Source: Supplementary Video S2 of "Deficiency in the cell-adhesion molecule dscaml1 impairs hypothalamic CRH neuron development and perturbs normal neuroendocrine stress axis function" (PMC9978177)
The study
The authors use zebrafish larvae to ask whether the cell-adhesion molecule gene dscaml1 has a role in the development of hypothalamic neurons that express corticotropin-releasing hormone (CRH), and in the hormonal stress axis these neurons control.

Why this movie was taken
It is part of the live imaging of CRH neurons in the neuroendocrine preoptic area (NPO). The larva carries crhb:LRLG, a knock-in reporter at the crhb gene, switched to GFP by injected Cre mRNA, so CRH neurons are green. Microglia carry mCherry (mpeg1:Gal4;UAS:NTR-mCherry) and are magenta. No dscaml1 mutation is mentioned for this animal. Larvae were anaesthetised and embedded in agarose at about 3 to 4 days post fertilization. Single panel; each frame is a maximum projection of a confocal z-stack. The printed clock runs from 0 to 420 min over 29 frames, about 15 min apart. A red X marks one green cell to follow. No scale bar is visible in the frames seen.

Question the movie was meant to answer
How do microglia and CRH neurons behave relative to each other over several hours, and what becomes of the marked cell?

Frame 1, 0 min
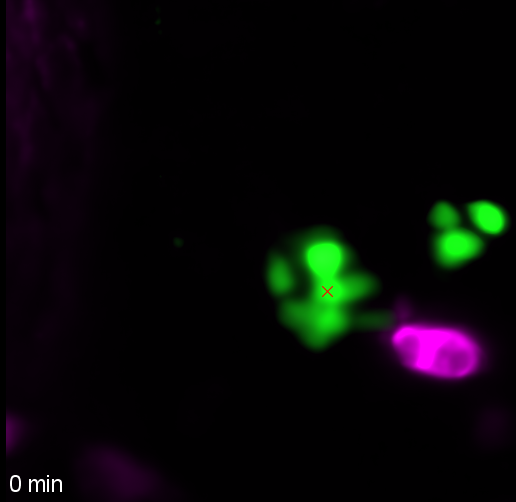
CRH neurons of the NPO are the top of the fish's stress axis: their peptide drives pituitary ACTH release, which in turn drives cortisol production by the interrenal gland. At 3 to 4 days this population is still being assembled, and in developing brains generally some newborn neurons die and are cleared by microglia, the resident macrophages, which engulf them and digest them in acidic phagosomes. The movie asks whether microglia here merely pass by CRH neurons or remove them, and whether a removed cell shows signs of dying first.

At the start, the GFP-labelled CRH neurons form a tight cluster of several somata, plus a separate group of three nearby. The marked neuron sits within the cluster, GFP-filled and pressed against its neighbours, with no obvious fragmentation; the projection flattens depth, so its outline and true contacts are uncertain. One short, dim process extends from the cluster toward a microglia.

That microglia is compact, with two large round compartments that exclude mCherry, probably phagosomes or vacuoles from earlier meals, since neither holds visible GFP. A faint protrusion rises from it near the tip of the CRH process, perhaps sampling its surroundings, but its body has not reached the marked cell and no engulfment is visible.

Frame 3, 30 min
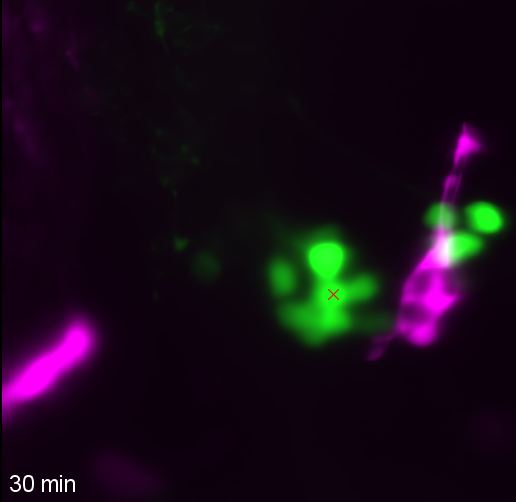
The microglia has switched from sitting compactly to patrolling, and it heads for the separate trio of CRH neurons, not the marked cell. In the first 15 minutes it raises a lobe and a small protrusion tip toward the trio. By 30 minutes it has stretched into a long leading branch with a flared tip beyond those somata, and its body has followed, leaving a thin process behind near the dim CRH process. In zebrafish microglia generally, such thick branches contain microtubules as well as actin (PMC9674339), so both probably drive this extension before the soma follows. Moving the soma is itself notable, because in the optic tectum at this age microglia mostly hold position while their branches sample (PMC9674339).

The mCherry now overlaps two of the trio, but both neurons keep rounded, GFP-filled somata, and in a projection this could be contact or passage above or below them. The microglia still carries large mCherry-poor compartments without clear GFP, so nothing shows it has eaten a CRH neuron.

A second, elongated microglia enters on the other side of the cluster, still well away from it. The marked neuron is essentially unchanged.

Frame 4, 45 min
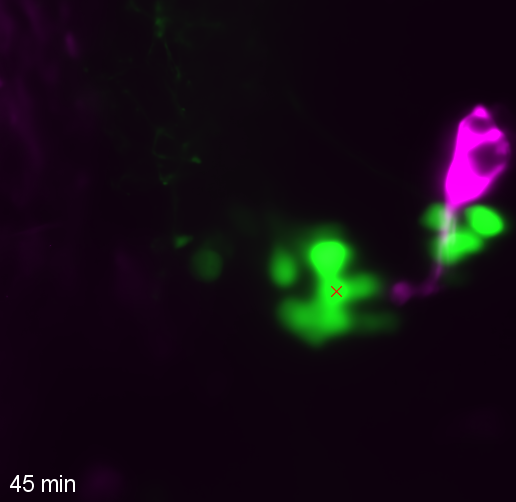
The microglia has finished its move past the trio. Its body now occupies the place its leading tip had reached, having advanced roughly four CRH-soma widths in 15 minutes. The branch therefore probably worked as a path for the cell body, with rear contraction pulling the soma and its mCherry-poor compartments forward.

All three neurons of the trio remain, GFP-filled and rounded, and the compartments still show no clear GFP. The earlier overlap was thus passage or brief contact, not engulfment, which suggests that proximity alone does not make a CRH neuron a target.

The microglia keeps a thin process that crosses two of these somata and ends in a dim bulb near the marked neuron's cluster, with a gap remaining. This may be a retracting tail or a sampling tip; one frame cannot separate them. The second microglia has left the imaged volume without reaching the cluster, and the marked neuron shows no clear change.

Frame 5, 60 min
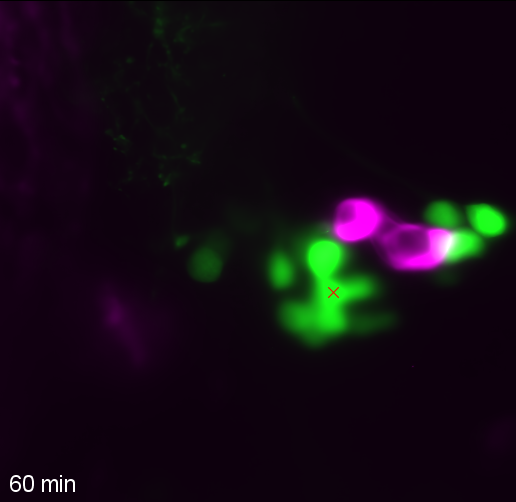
The microglia has reversed course within 15 minutes, leaving its position beyond the trio and coming back into the gap between the trio and the marked neuron's cluster. It is now drawn out into two lobes joined by a thin, dim bridge. The lobes hold one smaller and one larger mCherry-poor compartment, matching the pair seen before, so this is probably one stretched cell squeezing its contents forward rather than two microglia meeting.

The front lobe lies beside the bright CRH neuron next to the marked one, while the rear lobe still overlaps one neuron of the trio. All three trio somata remain, and neither compartment shows clear GFP, so this looks like renewed sampling without a meal. The earlier dim bulb is gone, and the new lobe did not form at its site, so it did not simply serve as the path for this return.

The marked neuron is unchanged and not visibly touched. A faint, elongated mCherry-positive cell, perhaps the second microglia, has appeared on the cluster's far side.

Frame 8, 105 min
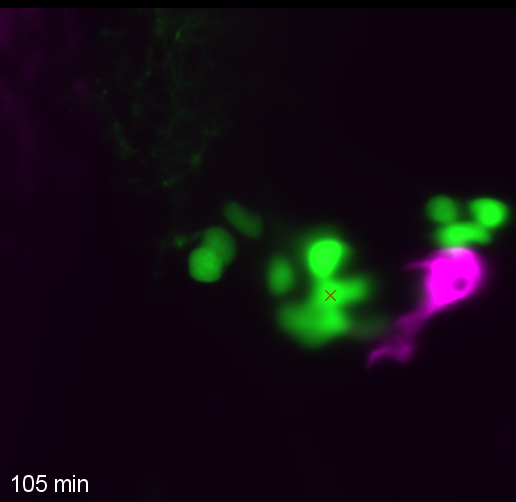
The microglia has abandoned its approach from the trio's side and begun probing the cluster from another. It first withdraws its front lobe and gathers into one compact body against the nearest trio neuron, supporting the one-stretched-cell reading. It then puts out a broad, thin lobe toward the cluster, loses most of it, and by 105 min has extended a long branch with a ruffled, forked tip, while its body moves little. The tip lies near the dim CRH process, still short of the marked neuron, which is unchanged. Such trial and withdrawal probably reflects actin-driven ruffling at the tips and microtubule support of the thicker branch, the arrangement known in zebrafish microglia (PMC9674339).

All three trio neurons persist; the nearest has broadened sideways under its neighbours, perhaps because the microglia presses on it. Only one small mCherry-poor compartment is now clear, so earlier cargo may have been digested or its vacuoles may be obscured.

Several far-side CRH somata brighten together while the dim process fades, more likely from focal drift than from crhb switching on.

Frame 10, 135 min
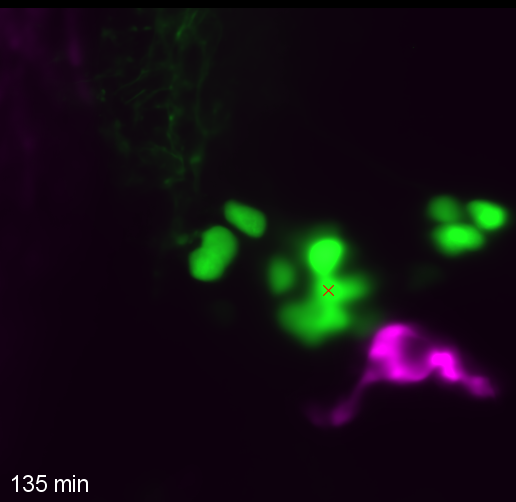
The microglia has moved its body off the trio and toward the marked neuron's cluster, following the branch it was testing at 105 min. The shift, about two to three CRH-soma widths, is complete by 120 min while the branch tip pushes further out, so this probe, unlike the withdrawn lobe, became a route. The body then stays put. By 135 min the old branch has thinned and dimmed, and a new knobbed process extends from the opposite side, suggesting the cell has traded travel for two-sided sampling.

The body now sits beside the dim CRH process, perhaps touching it, but not the marked neuron, which is unchanged. A large mCherry-poor compartment is clear again without evident GFP, so the earlier vacuoles were more likely hidden than digested, although a new one could have formed.

The nearest trio neuron draws in its sideways extension once the microglia leaves but stays oval, about one and a half times as wide as tall, so pressure from the microglia explains at most part of its shape; a change of focal depth could explain the rest. It survived prolonged proximity, again suggesting that closeness alone does not trigger engulfment.

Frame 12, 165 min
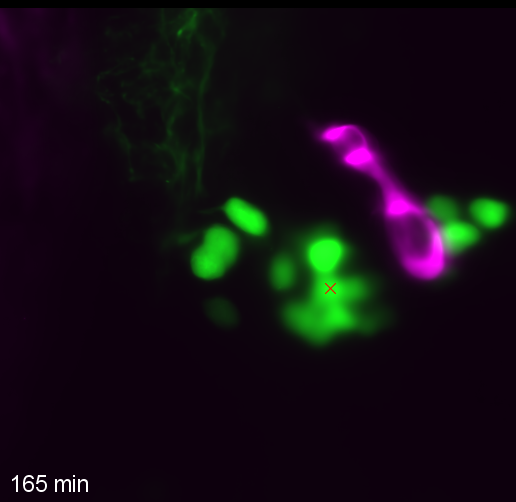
The microglia gives up the marked neuron's cluster without taking a cell and travels back to the trio. By 150 min it has withdrawn both side processes and sent one long, thin branch across two trio somata, with a faint fanned tip beyond, while its body barely moves. Over the next 15 minutes the body advances roughly three CRH-soma widths into the gap between trio and cluster, and a front lobe reaches past both groups. The lobe veers off the branch's line, so the branch probably set the general course but not the exact path.

The stretched cell again carries a small mCherry-poor compartment in front and a large one behind, supporting long-lived vacuoles over a fresh meal; neither contains clear GFP. The nearest trio neuron is overlapped at its edge, but all three persist.

The dim CRH process survives the microglia's visit, and the marked neuron is unchanged. A faint far-side soma grows clearer as nearby fibres also shift in appearance, so focal drift is likelier than new crhb expression.

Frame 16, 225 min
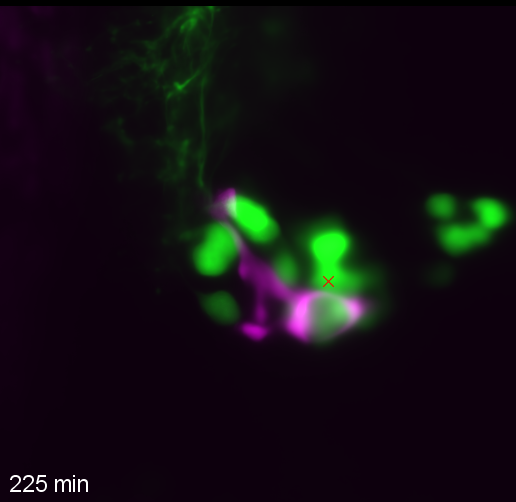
The microglia ends another visit to the trio and, for the first time, brings its body onto the marked neuron's cluster. Until 195 min it stays compact, its two lobes overlapping two trio neurons. By 210 min it has stretched away, with a dense front and a fine process crossing the CRH somata next to the marked cell. In the next 15 minutes the body follows that process about three soma widths, again using a probe as a route. All three trio neurons are still there, so even this longer overlap ended without a meal.

At 225 min GFP shows inside the large mCherry-poor compartment. Because that vacuole was GFP-free before and now lies over bright somata, this is more likely superposition than engulfment, though an early phagocytic cup is possible. The microglia's rim reaches the edge of the marked neuron, which remains GFP-filled without visible fragmentation.

New branches thread between the far-side CRH neurons, one tip overlapping the elongated soma, so the microglia is probably sampling several cells at once rather than committing to one.

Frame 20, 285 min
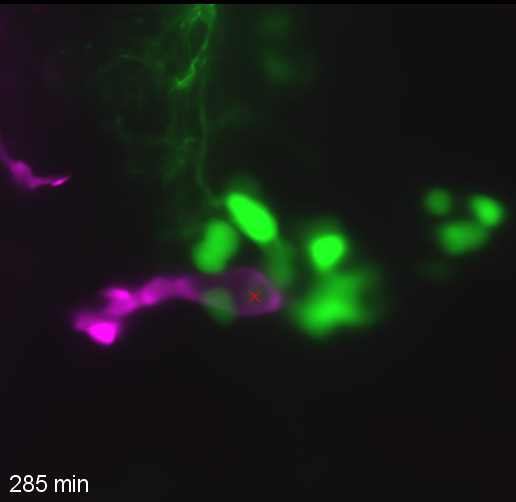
The microglia has probably engulfed the marked CRH neuron. At 240 and 255 min its body draws back beside the marked cell, which stays GFP-filled without visible fragmentation. The large compartment loses most of its GFP on leaving the somata, supporting superposition at 225 min. The cluster yields around the microglia: one small soma shifts by about a quarter of its width, and the shoulder where the microglia lay at 225 min loses nearly half its GFP by 240 min while the adjoining soma does not. A neuron there may have been pushed out of depth or also taken; no GFP-filled cargo is seen.

By 270 min the microglia has surged back, its dense mCherry lying over the marked neuron and the gap that has opened below it, perhaps a phagocytic cup. The neuron is still bright, shifted against its bright neighbour. Fifteen minutes later that soma is gone, and the stretched microglia's thin-rimmed rear compartment, now bearing the tracking mark, holds only about a twentieth of its GFP brightness, though more than the haze measured there earlier. Acidification may be quenching the cargo; zebrafish microglial phagosomes fuse with a single digestive compartment, the gastrosome (PMC13250125).

Uptake thus took at most about 30 minutes, close to the 27-minute average from first response to engulfment of laser-killed spinal neurons (PMC4553390). The lack of fragmentation does not exclude exposed phosphatidylserine, which GFP cannot report.

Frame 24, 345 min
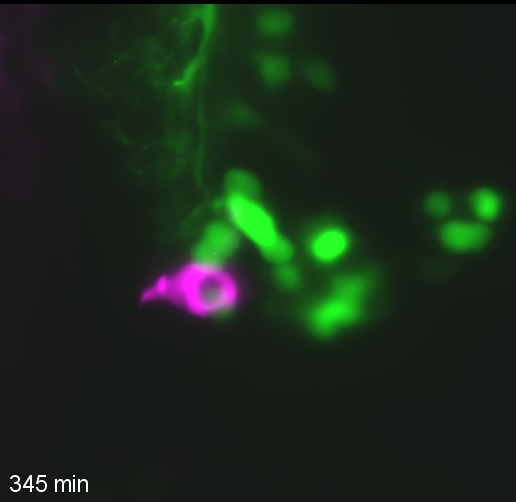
The microglia has vacated the marked neuron's site, and no GFP-filled soma reappears there. GFP at the site falls by about half between 285 and 345 min while the soma just below keeps its brightness, so neither covering nor general dimming explains the loss, and the case for engulfment strengthens. By 300 min the rear compartment has withdrawn from the site, but the front retracts too, and by 330 min the cell has rounded up over a dim far-side CRH soma. Retraction probably comes from actomyosin contraction. A tip beside the nearby CRH somata at 330 min is gone by 345 min, when a short process points away from the cluster and a faint branch runs alongside the far-side neurons, so sampling continues.

The large pale compartment gives way to a smaller, sharply rimmed one. A phagosome shrinking as its contents are digested would look like this, but so would a compact cell whose cytoplasm covers its vacuoles. Its faint GFP is not good evidence of cargo, since the dim CRH soma stays in place beneath it as the microglia moves. The remaining neighbours and the trio persist, so removal still looks selective. Somata below the bright elongated neuron sharpen, more likely through focus than new crhb expression.

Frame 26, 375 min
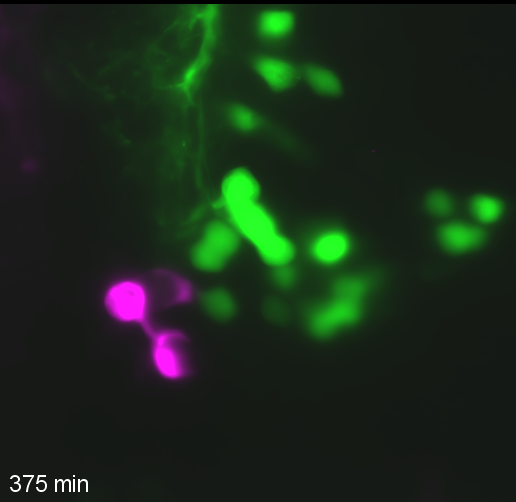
The microglia draws back from the CRH somata, and its withdrawal strengthens the case for removal: the marked neuron's site still holds no GFP-filled soma. By 360 min its dense body has shifted about two soma widths outward, and it then nearly stops. A second lobe pushes away from the cluster, and by 375 min the bridge joining them has lengthened and thinned. This is probably stretching as before, though division would look similar.

A large, thin-rimmed compartment trails toward the cluster and then pulls back from the dim CRH soma, which stays in place and intact. That confirms the faint GFP at 345 min was superposition. The return of a large pale compartment suggests that compaction had hidden it, rather than digestion shrinking it. It holds no GFP above the surrounding tissue, compatible with quenched or digested cargo but equally with an older vacuole.

The other neighbours and the trio persist. Far-side somata brighten and sharpen together while the cluster begins to dim and the trio stays steady, the pattern expected from drift in depth rather than crhb induction.

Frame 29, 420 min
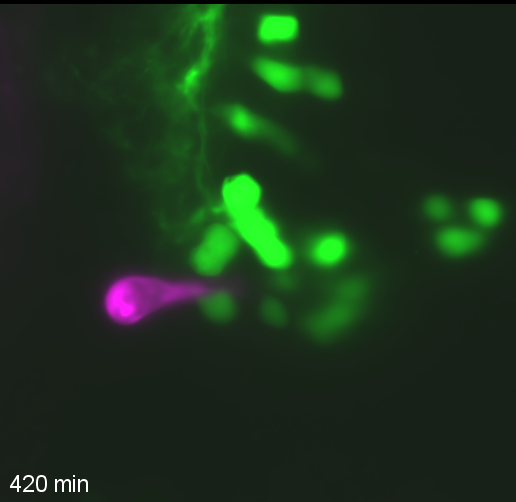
The microglia keeps its body in place and resumes sampling toward the CRH somata. By 390 min mCherry-rich cytoplasm has flowed out of the outward lobe, leaving a thin-rimmed, GFP-free compartment against the body, while a branch reaches back and its tip crosses the dim CRH soma. By 405 min the compartment is no longer separate. It was probably drawn back in, which favours stretching over division. The branch's sharp tip gives way to a fainter, frayed one, and by 420 min the branch tapers along that soma, which remains intact.

The body shows paler, mCherry-poor regions at 405 min without clear GFP, so its cargo, if retained, is quenched, digested or hidden.

No GFP-filled soma has returned to the marked neuron's site, while its other neighbours and the trio persist, although the neighbours have now dimmed strongly, probably with depth. The movie therefore supports selective removal after repeated sampling. Engulfment remains inferred, because only a faint trace of GFP was ever seen in the microglia's compartment, and whether the neuron was already dying remains open.

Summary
CRH neurons drive the hormonal stress axis, and microglia can remove some neurons as such populations form. Here one microglia, already carrying large mCherry-poor vacuoles, repeatedly sampled CRH neurons by extending branches, and its body often followed. It passed the trio by 45 min, turned back by 60 min, probed the marked neuron's cluster at 105–135 min and returned to the trio by 165 min. All three trio neurons outlasted these visits.

Its body reached the cluster at 225 min, drew back beside the marked neuron, and surged over it at 270 min, when the neuron was still bright but parted from its lower neighbours. By 285 min that soma was gone, and the microglia's thin-rimmed rear compartment held about a twentieth of its GFP brightness. The microglia then retracted, rounded up by 330 min, and was sampling again by 390–420 min. The most likely reading is engulfment within about 30 minutes, after hours of sampling.

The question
The movie answers it partly. It shows clearly that microglia and CRH neurons meet repeatedly, usually without removal: the trio is overlapped at 60 and 165 min, yet persists at 420 min. The marked neuron was probably engulfed between 255 and 285 min. Its absence is sound through 345 min, because the soma below keeps its brightness while GFP at the site falls; after 375 min the whole cluster dims, probably through drift in depth, so later absence is weaker evidence.

The faint GFP in the compartment at 285 min supports uptake, but closure of a phagosome was not seen, and the mark's move into the microglia is the authors' tracking, not independent proof. The cluster's shoulder also lost GFP between 225 and 240 min after the microglia lay on it, so a second neuron may have been displaced or taken. CRH neurons also shift position over hours in the study's other movie, so displacement deserves weight, although the marked soma vanished within 15 minutes. Whether it was already dying remains unresolved.

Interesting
First, the marked neuron disappeared without visible fragmentation, while other visited neurons persisted. It may have displayed an early "eat-me" signal, or been taken alive. Confidence is moderate for selectivity and low for cause. Annexin V and caspase reporters would show whether death signals come first; ablating microglia with metronidazole, using the NTR they carry, would show whether such neurons otherwise survive.

Second, bright GFP at 270 min had become a faint trace by 285 min. Zebrafish microglial phagosomes fuse with a single digestive compartment, the gastrosome (PMC13250125), and the vacuoles present from the start could include it; fusion with an acidic compartment could quench GFP quickly. Confidence is low. A pH-stable neuronal reporter with a lysosomal dye, and bafilomycin, would test this.

Third, the body often followed a branch (30–45, 120 and 225 min) but abandoned other probes, and the final capture was made close to the cell body. In zebrafish microglia, most captures of dying neurons use branch tips, branches need microtubules, and movement of the centrosome into a branch predicts success (PMC9674339). Branches here may choose routes more than make captures. Confidence is moderate. Faster imaging with microtubule, centrosome and actin reporters could test it.

